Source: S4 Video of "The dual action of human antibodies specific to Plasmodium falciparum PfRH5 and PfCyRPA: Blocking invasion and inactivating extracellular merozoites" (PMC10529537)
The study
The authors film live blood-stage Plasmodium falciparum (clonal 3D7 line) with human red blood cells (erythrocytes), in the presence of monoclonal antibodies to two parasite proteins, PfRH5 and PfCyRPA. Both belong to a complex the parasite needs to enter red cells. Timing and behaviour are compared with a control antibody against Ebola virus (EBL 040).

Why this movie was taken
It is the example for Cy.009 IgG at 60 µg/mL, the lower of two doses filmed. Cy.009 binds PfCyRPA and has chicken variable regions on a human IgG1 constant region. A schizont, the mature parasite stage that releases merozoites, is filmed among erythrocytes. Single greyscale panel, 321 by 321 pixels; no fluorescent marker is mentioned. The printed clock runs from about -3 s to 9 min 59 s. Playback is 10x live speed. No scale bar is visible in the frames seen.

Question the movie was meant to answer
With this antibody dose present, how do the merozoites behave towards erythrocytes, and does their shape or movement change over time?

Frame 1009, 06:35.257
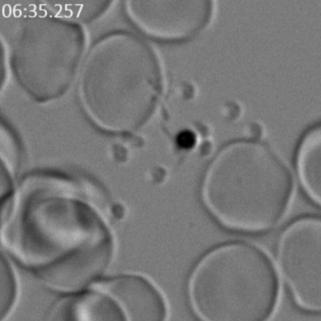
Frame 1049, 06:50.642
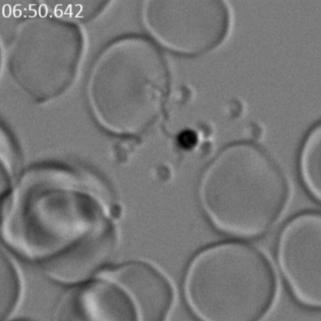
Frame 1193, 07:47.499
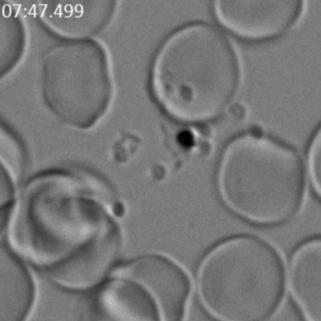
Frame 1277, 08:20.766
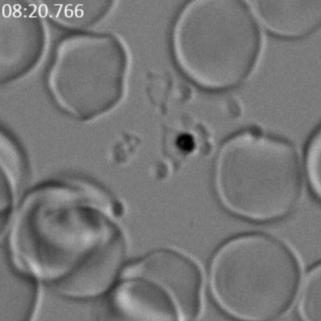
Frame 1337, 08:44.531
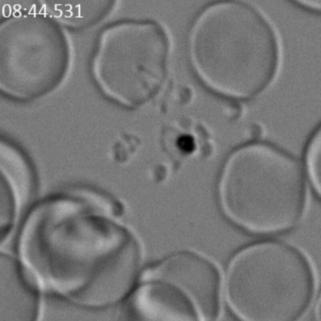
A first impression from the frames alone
The wandering haemozoin body becomes nearly immobile when strands appear around it. Seen on the sheets: the haemozoin shifts by up to roughly a micrometre between sampled frames until about 6:15, then stays almost in place from about 6:32 to the end, while erythrocytes still drift. The notes place the strand toward the branched parasite at about 6:23 and a tail beside the haemozoin at about 6:11. Inference: outgrowths from one or more parasites may have caught and anchored the residual body, which would mean they are adhesive and mechanically competent. The notes describe the early jostling but not this arrest. Simple sticking of the residual body to the floor is the main alternative.

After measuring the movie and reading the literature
Malaria pigment body settles without needing strands
The dark pigment body left when a malaria parasite bursts its host cell gradually slows almost to a halt, but in four of five other films it stopped with no parasite outgrowth touching it, so an outgrowth is not needed and ordinary sticking is the likeliest reason.

When a malaria schizont bursts it leaves a dark haemozoin body. The first reader saw this body wander until about 6:15 and then stay put, and suggested that outgrowths from nearby parasites had caught it.

The late stillness is real; a distinct arrest is not. In one body tracked through all 382 distinct frames, the median step fell from 7-14 pixels in the first 40 s to about 2 at 90-320 s, 1.15 at 320-370 s, 0.8 after 385 s and 0.5 at the end. Over the whole movie a straight decline fits better than a single step. After 90 s a step at 400 s (379-406 s) fits about as well as a line, and this does lie close to the moment when a tail (369-372 s) and a thin strand (381-386 s) reach the body. Yet motion had dropped by as much around 280-300 s, before contact.

The comparison movies speak most clearly. In four of the five opened, haemozoin stopped with no strand visible at it: at about 90 s in S1 with control antibody, 230 s in S2, 351 s in S10 and 523 s in S7. S7 also holds two bodies from earlier ruptures that stay fixed throughout. In S5 the body left the field, so arrest could not be tested. These four stops are abrupt, unlike the gradual decline here, so they show that strands are not required but not that the route was identical.

Within the main movie, by about 475 s the middle of the strand lies 15-25 pixels from the body's centre with background between, and the body then becomes stillest. A faint line at the strand's upper corner leaves some contact possible.

The best explanation is ordinary sticking, to the floor or to merozoites lying against the body from early on, at about 75%. The contact surface is unseen and no strand was cut, so the mechanism is inferred. A 2007 study already describes release sites as lasting footprints on the chamber wall that include the haemozoin-containing vacuole. The source paper reports the outgrowths as pseudopodia of "pseudo-rings"; its figures, all viewed, do not plot haemozoin motion.

What remains is one small event: a shift of a few pixels around 365-400 s and a return of about 4 pixels at 470 s. A strand might have tugged the body, but a red cell was clearing it at the second shift. Many more contacts, or cutting a strand, would be needed.

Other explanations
1. Strands catch and anchor the body (~12% as main cause; some added restraint possible).
For: contact at 369-386 s lies next to the best step; the body shifted ~4-7 px upward around 365-400 s and ~4 px back at ~470 s.
Against: 4 of 4 testable movies arrest without strands; the drop at contact (0.72) is no larger than drops at 280-300 s before contact (0.57-0.63); stillest after the strand's middle separates. A faint line from the strand's upper corner to the body leaves detachment unproven. Cutting the strand cannot be done here.
2. Red cells confine or push the body (~8% as main cause; likely causes some shifts).
For: one lies beside it in frames around 240-270 s and another at 425-475 s; the ~4 px step at ~470 s comes as that cell clears. In S2 and S10 red cells are near the arrested body.
Against: still at 530-600 s with no red cell touching; S1 and S7 arrest without red-cell contact.
3. Tracking, focus or stage artefact (~5%).
For: thresholded area falls from ~270-290 to ~240 px around 440-470 s, a possible focus or height change.
Against: much of the slowing precedes it, and the same kind of tracking recovers both moving and fixed bodies.

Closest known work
Nearest, opened: PMC1885441 (Malar J 2007; passages read). Each P. falciparum release site leaves a footprint on the chamber wall: separated parasites, a haemozoin-containing digestive vacuole and membrane fragments, stable for hours, final form in about 20-30 minutes. Same: the pigment vacuole ends up fixed near the release site with no antibody or strand needed. Differs, and all that is left as new: the frame-by-frame time course of its slowing (not in the passages read) and one coincidence with a pseudo-ring outgrowth.
PMC12116788 (EMBO Rep 2025; passages read): merozoites become amoeboid within minutes of invading, with motile limbs inside red cells. Same kind of outgrowth; no capture of haemozoin in the passages read.
PMC10529537 (source): pseudo-rings described, no haemozoin arrest found.
Other search hits seen as titles and openings only.

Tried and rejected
- One sharp arrest in the main movie: rejected; over the whole movie a straight decline fits better (225 against 274).
- Merozoites as a noise reference: template tracks slipped (minimum scores 0.25-0.59); fixed haemozoin in S7 gave the floor instead, but at a different pixel scale.
- Automatic red-cell sizing failed, so physical sizes are estimates.
- S5 tracking jumps to other objects from ~300 s; those values are discarded.
- Not possible here: cutting the strand, seeing the contact surface, more strand-contact events in this movie. Not done: other movies with pseudo-rings (S3, S6); the limit of five movies was used.

